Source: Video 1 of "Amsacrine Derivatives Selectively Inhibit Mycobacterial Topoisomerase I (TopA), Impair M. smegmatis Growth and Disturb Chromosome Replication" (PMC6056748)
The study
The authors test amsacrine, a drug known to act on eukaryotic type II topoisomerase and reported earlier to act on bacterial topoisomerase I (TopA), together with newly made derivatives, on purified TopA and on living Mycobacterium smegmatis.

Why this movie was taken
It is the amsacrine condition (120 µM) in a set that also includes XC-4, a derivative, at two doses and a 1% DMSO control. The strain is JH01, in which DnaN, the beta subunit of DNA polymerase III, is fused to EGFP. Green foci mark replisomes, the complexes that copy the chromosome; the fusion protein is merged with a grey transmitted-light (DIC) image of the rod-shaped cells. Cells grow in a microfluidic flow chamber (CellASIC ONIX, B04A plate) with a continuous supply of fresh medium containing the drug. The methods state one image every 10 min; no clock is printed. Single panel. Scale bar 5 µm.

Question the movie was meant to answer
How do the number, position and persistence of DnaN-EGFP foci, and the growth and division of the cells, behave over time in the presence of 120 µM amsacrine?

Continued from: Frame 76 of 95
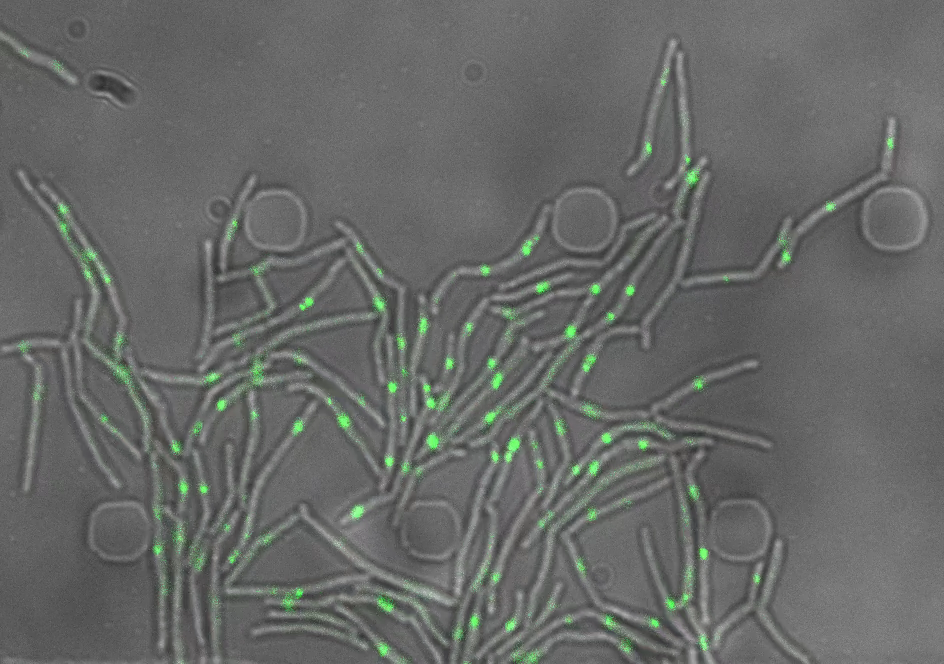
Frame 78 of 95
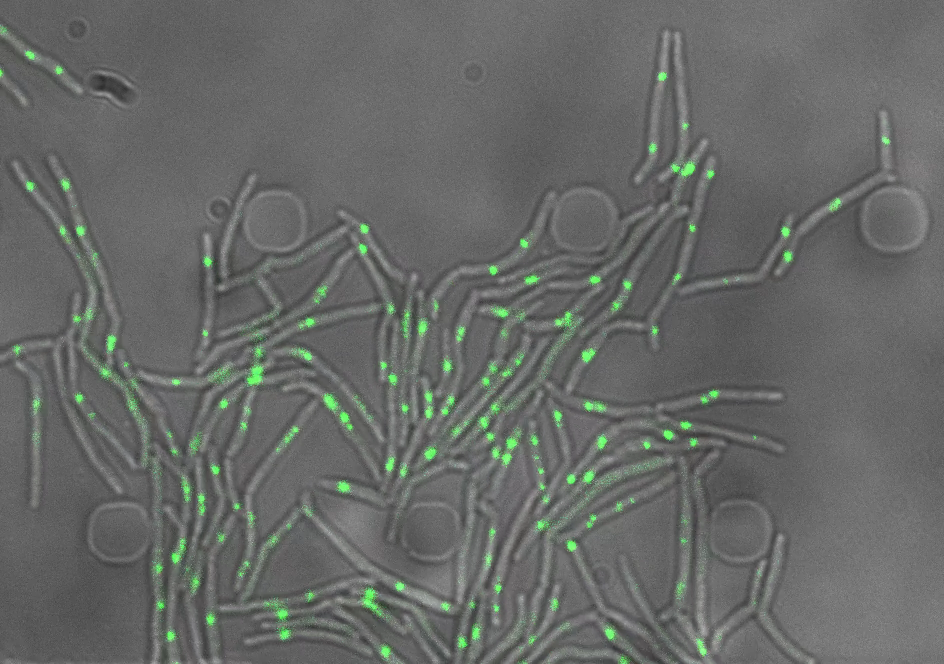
The cells regain sharp replisomes after the general softening at about 12.5 h in 120 µM amsacrine: both DnaN foci in the isolated upper-left rod return within 10 min. That supports the earlier focal-shift reading over widespread termination or fork collapse.

Some changes look like true replication turnover. The sideways daughter's inner part gains a bright, compact focus near its outer, protruding end within 10 min and keeps it, while its inner stretch shows only weak spots. Reloading has therefore begun at one end of this cell, about 40 min after its last focus vanished. The thick, hazy rod left of the lower central pillar forms faint spots, then two separated compact foci over 20 min, as expected if clamps reload on two chromosome copies. The upright rod just left of the upper-left pillar, dark at the start, gains one focus and then a second. Conversely, the right-hand rod beside the lower-right pillar loses two bright foci to haze in the last 10 min while others stay sharp, so termination is plausible, though fork loss is possible.

The recently divided daughter beside the lower central pillar swings outward with its focus intact.

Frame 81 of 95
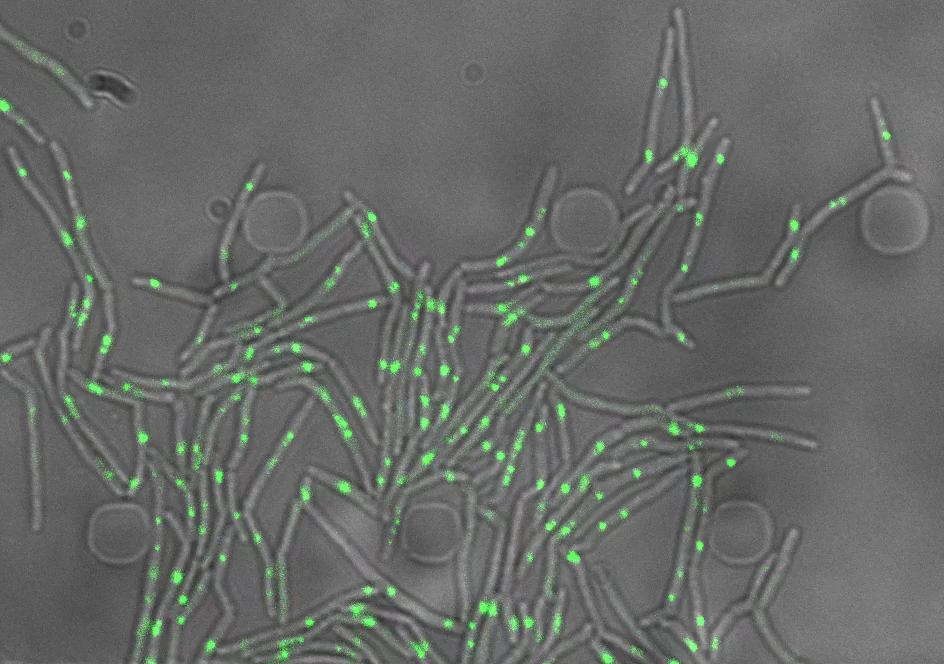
The cells are still dividing and reloading replisomes after about 13 h in 120 µM amsacrine. The upright rod left of the upper-left pillar, which had just formed two DnaN foci, snaps within 10 min; its outer daughter swings out with a bright focus while the inner one fades. The dark rod beside it gains one focus, then another, probably on separate chromosome copies.

The right-hand rod beside the lower-right pillar regains foci within 10 min, as does its hazy neighbour. Its earlier loss was therefore at most a brief gap or a focal shift, not lasting fork collapse. Conversely, the isolated upper-left rod fades to haze over 30 min as a nearby rod brightens, so termination is plausible there.

At the right pillar, a cell end now projects past the hinge, exposing a separate pole and favouring division over buckling. The sideways daughter's inner part keeps the bright focus at its outer end, while its inner stretch still shows only weak spots. If this cell holds two chromosome copies, one in each half, they are not starting replication together.

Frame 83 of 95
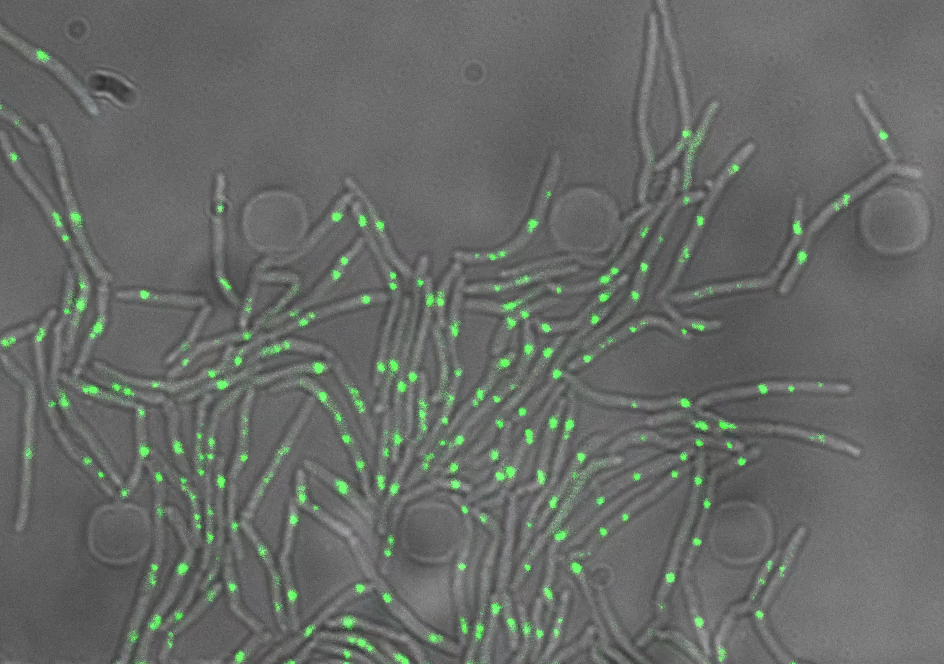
The cells are still starting new replication rounds at nearly 14 h in 120 µM amsacrine. The isolated upper-left rod gains one DnaN focus within 10 min, which brightens over the next 10. Its preceding haze was therefore a pause or a focal shift, not permanent fork collapse. Several hazy rods in the central bundle likewise form compact foci, mostly within the first 10 min, while the rod leading from the bundle to the right-hand arms does so only in the last 10. These different timings fit individual cell cycles better than a shared focal change.

Other cells lose replisomes. The left upright rod beside the upper pillar dims, then loses both foci, and a lower bundle rod fades largely to haze, consistent with termination, though fork loss is possible. The rod left of the upper-left pillar swings upright within 10 min, keeping two widely separated foci. The inner sideways daughter keeps a bright focus in its outer end and only weak spots in its inner stretch, so its two halves remain in different replication states.

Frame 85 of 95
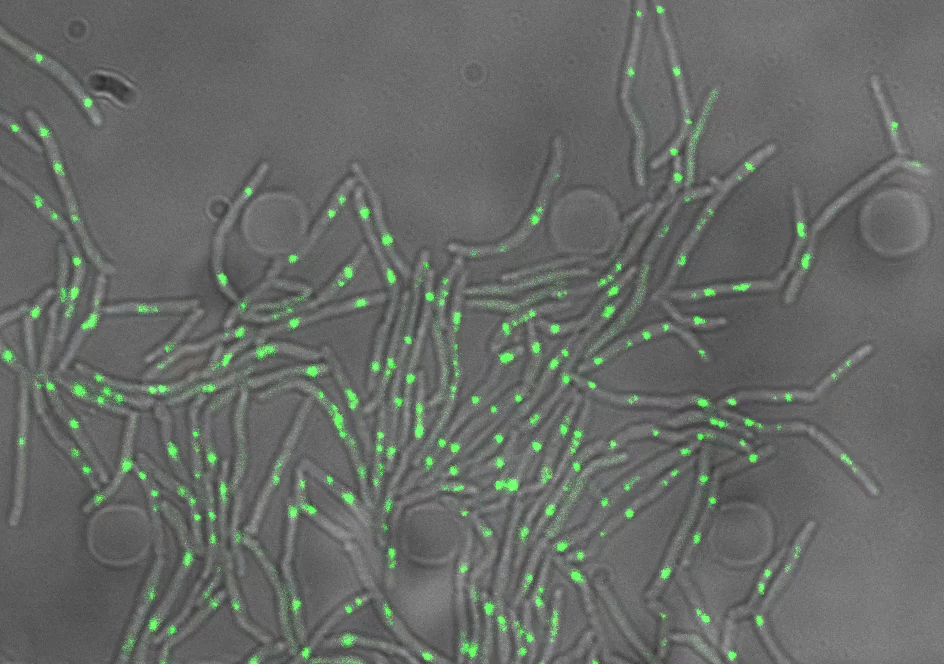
The cells are still starting replication and dividing at about 14 h in 120 µM amsacrine. The inner stretch of the sideways daughter's inner part, which has held only weak spots for about 1.5 h, gathers them into two separate compact DnaN foci in the last 10 min, while the focus in the outer end persists. The two halves of this one rod have therefore reloaded clamps more than an hour apart. Staggered initiation explains this better than permanent fork loss, though a drug-related delay in the later half is possible.

The two long right-hand arms bend near mid-length about 10 min apart, the lower one first and the upper one sharply in the last 10 min, with DnaN signal on each side before and after. This near-synchrony fits related cells on similar cycles.

Of the upright pair beside the upper pillar, both dark at first, the right rod gains foci within 10 min and the left about 10 min later, while bending near its middle. The isolated upper-left rod also gains a second, distant focus. Meanwhile, a rod near the upper pillar and two in the lower-left bundle fade to haze as neighbours stay sharp, consistent with termination, though fork loss is possible.

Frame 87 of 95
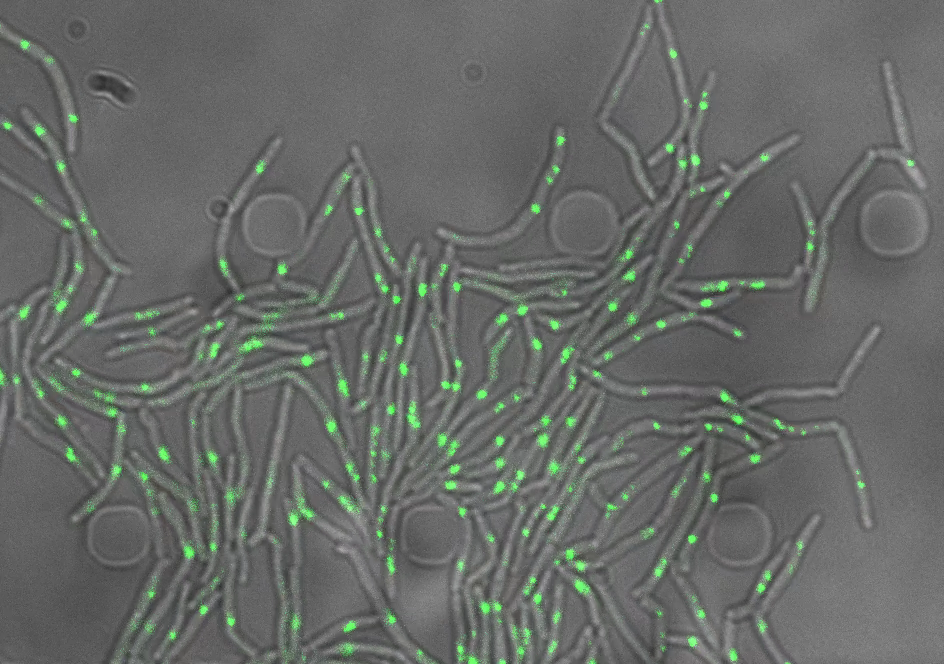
The cells keep dividing at just over 14 h in 120 µM amsacrine, and replication is in different states as they do so. The sideways daughter's inner part breaks at its long-standing bend within the first 10 min, just under 3 h after it was itself born. Its outer daughter comes away with the focus it has carried, and its inner daughter keeps two bright foci, so both are replicating as the wall parts. The outer part beside them loses its last focus to haze over the same interval while neighbours stay sharp, probably at termination.

The isolated upper-left rod bends sharply in the last 10 min with DnaN foci in both halves. The left upright rod beside the upper pillar instead hinges while its foci fade to weak spots. Both right-hand arms keep opening their new hinges, supporting division; one outer daughter retains a focus while the other goes dark, probably between rounds.

The hazy rod near the upper pillar gains two separated foci within 10 min and keeps them, so its recent loss was brief or focal, not lasting fork collapse. Conversely, a rod right of the upper-left pillar loses its bright foci to haze for the last 10 min, consistent with termination, though fork loss is possible.

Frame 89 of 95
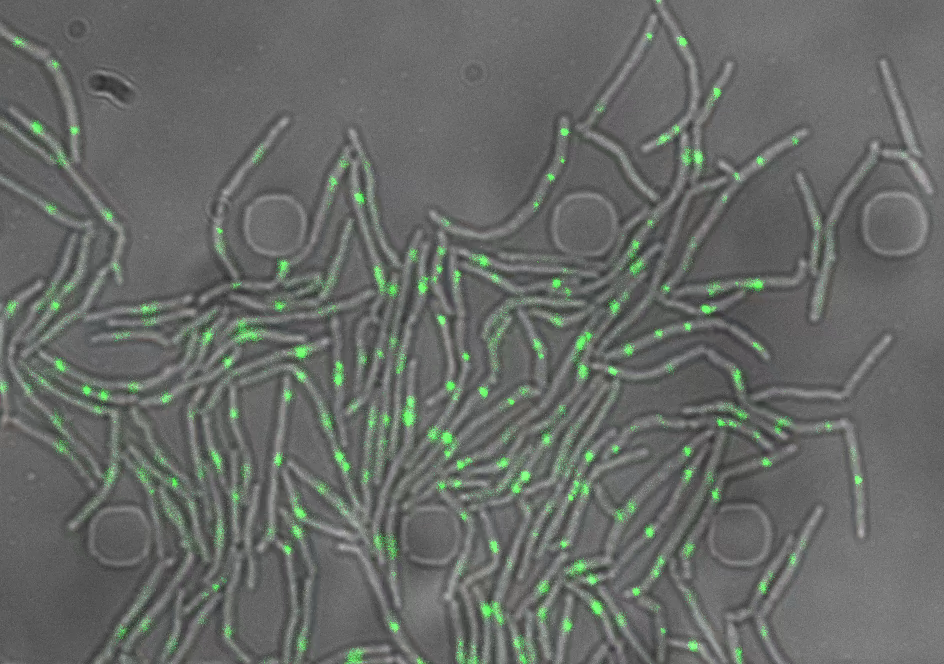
The cells are still starting replication and pausing independently at nearly 15 h in 120 µM amsacrine. The tall, dark rod left of the lower central pillar gains one DnaN focus within 10 min, then a second near its other end, as expected if two chromosome copies begin replicating. A hazy horizontal rod left of the upper pillar forms two foci in the first 10 min and keeps them. Just below it, the hooked rod loses its bright foci to haze lasting both frames. Termination with clamp unloading is plausible, though fork collapse would look similar.

The left upright rod beside the upper pillar keeps opening its hinge, supporting division; its outer daughter retains weak spots while the inner stays dark. The inner stretch of the upper right-hand arm first arches, then kinks sharply, so it may be dividing or buckling as growing cells push on it. Along the right pillar, the sideways daughter's outer part develops a small bump on its flank, possibly a cell end at a new division site. It stays hazy in the first 10 min, when other cells are sharp, so its pause looks real.

Foci soften broadly in the last 10 min, so fading in the newly freed daughter next to it may be focal.

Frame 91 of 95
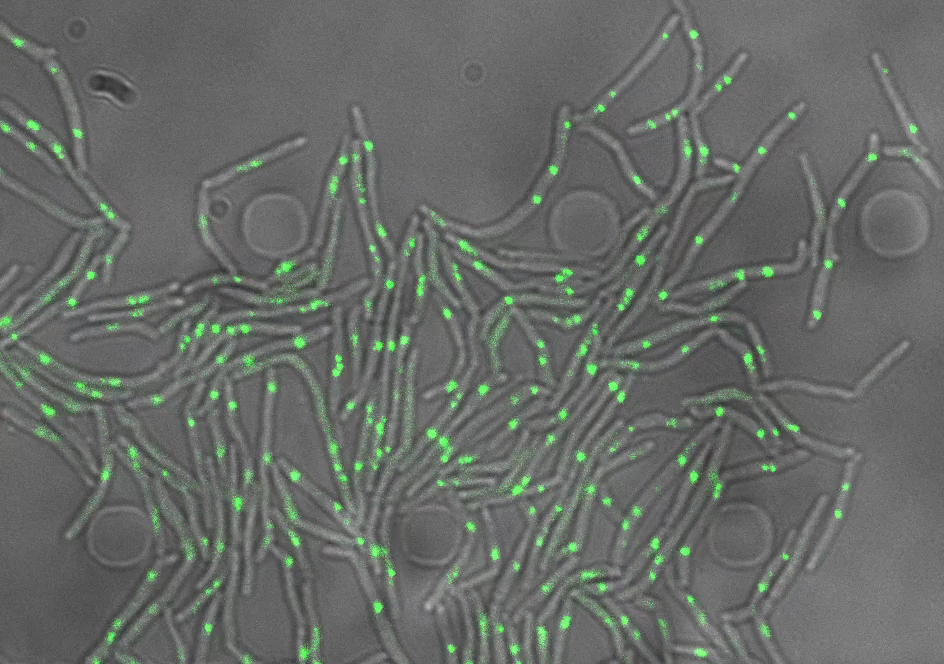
The cells regain sharp DnaN foci at about 15 h in 120 µM amsacrine, and some also start new rounds. The sideways daughter's outer part, along the right pillar, goes from even haze to four separate compact foci within 10 min and keeps them. Because it stayed hazy for about 40 min, mostly while neighbours were sharp, this is probably reloading on several chromosome copies rather than refocusing. The small end on its flank projects further, supporting a division there. The freed daughter beside it instead stays hazy after refocusing, so its loss was probably termination.

The left upright rod's dark inner daughter gains one focus within 10 min and keeps it, as the outer daughter's weak spots become compact. The dark daughter above the right pillar follows only in the last 10 min, after neighbours were already sharp, which favours a new round.

A rod in the central bundle goes the other way, from two bright foci to one to even haze over 20 min, as expected if its rounds finish, though fork loss is possible. The upper right-hand arm's outer daughter stays dark, so its pause looks real.

The lower arm's outer daughter folds inward, mostly in the last 10 min, as its focus becomes two, probably separating sister forks. Beside the upper-left pillar, the hinged rod's outer half swings outward, supporting division.

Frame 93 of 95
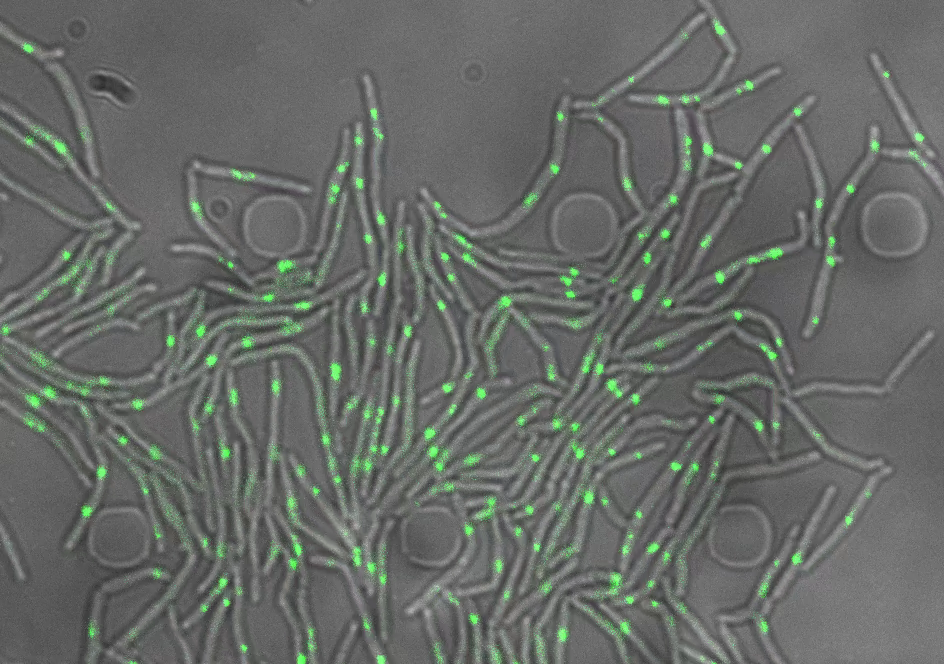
The cells still divide and turn over replisomes at just over 15 h in 120 µM amsacrine. A rod below the lower-left pillar hinges sharply within the first 10 min. The long rod left of the right pillar, the sideways daughter's outer part, has a growing cell end projecting from its flank near mid-length, with foci on both sides. Its septum had therefore already given way, roughly 3 h after its last division, and the new pole is now extending. The top rod right of the upper pillar kinks in the last 10 min, but only its outer half carries a focus. If this is division, its daughters differ in replication state.

The freed, hazy daughter beside that long rod forms a focus in the last 10 min, probably starting a new round after a pause of about 40 min. Conversely, two rods left of the lower-right pillar go from bright foci to lasting haze in the first 10 min while neighbours stay sharp, consistent with termination, though fork loss is possible.

The upper right-hand arm's outer daughter stays dark, extending its pause beyond an hour. That exceeds the half-hour gap typical without drug (PMC6761567), so a drug-related delay in this cell is possible, though its single time course cannot show it.

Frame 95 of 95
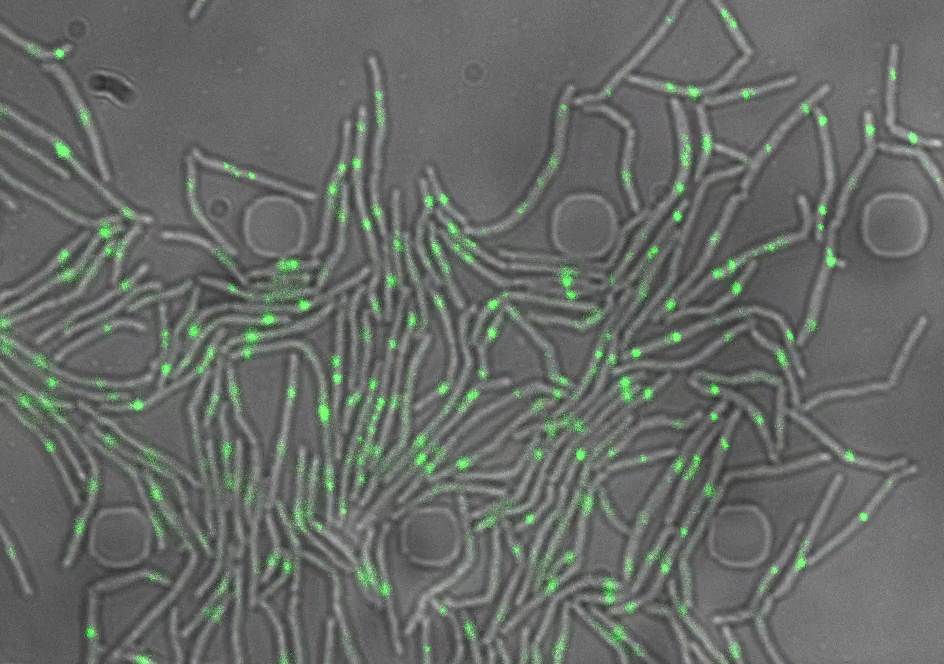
The cells end the movie still dividing and turning over replisomes, nearly 16 h into 120 µM amsacrine. Two neighbouring rods left of the lower central pillar hinge together in the first 10 min; their outer halves swing upright carrying DnaN signal, while the inner halves look mostly dark. The rod beyond the right pillar bends sharply in the last 10 min, with a focus in each half.

Replication probably restarts in the curved upper-left rod, which gains a focus in the first 10 min and keeps it, and in the lower right-hand arm's inner stretch, which gains one in the last 10. The curved rod beside the upper pillar fades gradually to haze, as at termination, though general softening may contribute. The upper arm's outer daughter remains dark.

Overall, individual pauses without population-wide arrest suggest that any TopA inhibition here is too weak, or too well compensated, to stop the cycle. Subtler slowing needs the DMSO comparison.

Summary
*M. smegmatis* rods copy their chromosome at replisomes, where loaded DnaN clamps form foci, then divide, and the sisters often snap into a V. TopA relaxes negative supercoils that could disturb this process. Over nearly 16 h in 120 µM amsacrine, about ten rods become a crowded microcolony of well over a hundred. In the first 2 h two sisters lengthen by about 40% (doubling near 4 h) and lose their foci; by 4 h they have re-formed foci and one has clearly snapped. Their daughters divide about 5 h later. The next cycles are faster: the daughter that swings sideways at about 7.7 h doubles its length in roughly 2.7 h, divides about 3.5 h after its birth, and its two parts divide about 3 h after that. From 12 h to the end, cells keep hinging and gaining or losing foci out of step with one another. Several gaps last 30–40 min; a few cells stay hazy or dark for over an hour. The rods remain slender, with no obvious lysis, general filamentation or lasting population-wide loss of replisomes. Many field-wide losses of foci (frames 13, 76, 89, 95) coincide with shifts of focal plane and are not biological.

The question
The movie answers this largely. At this dose, most cells carry one to a few DnaN foci, often in both halves before they snap (frames 37, 56, 61, 87). Foci come and go in individual cells, and dark or hazy cells regain them (frames 25, 74, 77, 85, 90). Growth and division continue throughout (frames 1, 25, 49, 69, 86, 95). Amsacrine at 120 µM therefore does not visibly arrest replication, growth or division here. The shorter DMSO movie of the set looks broadly similar: cells carry one to several foci, turn hazy for about 20–40 min and recover, and one rod lengthens by nearly half in 100 min, a doubling time near 3 h. In the XC-4 movie at 120 µM, by contrast, nearly all foci give way to haze by about 8–9 h and only a handful of cells form, so an arrest would have been recognisable. Mild slowing is not excluded: the early cycle was slow, and gaps over an hour exceed the half hour typical of drug-free cells (PMC6761567), but few cells were followed. The movie does not measure TopA activity. Focal drift and crowding limit late counts, and ten-minute intervals miss brief events.

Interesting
1. *Replication before separation.* Many rods have foci in both halves before they snap (frames 37, 61, 76, 85). Some *M. smegmatis* cells are known to start a new round before division (PMC5871693), so this need not be a drug effect. Whether the septum is already closed when the new round starts is unclear. A septum dye with an origin marker, imaged every 2 min, would resolve it.

2. *Halves of one rod out of step.* Some probable sisters change together (frame 85), but in the inner part of the sideways daughter one end reloads clamps at frame 77 and the other only at about frame 85, just before the rod breaks between them (frame 86). An unseen septum may already have split the cell, and pole age or uneven drug stress could set the delay. The stagger is clear, its cause uncertain. Lineage tracking in drug and DMSO, with z-stacks, a septum dye and a *lamA* mutant, would test it.

3. *Hinges may shape the colony.* Cells snap, stay joined and fold into parallel bundles (frames 13, 56, 95). Lasting wall links probably help, although pillars and crowding contribute. Comparing mutants in septal wall hydrolases, or pillar-free chambers, would separate these effects.

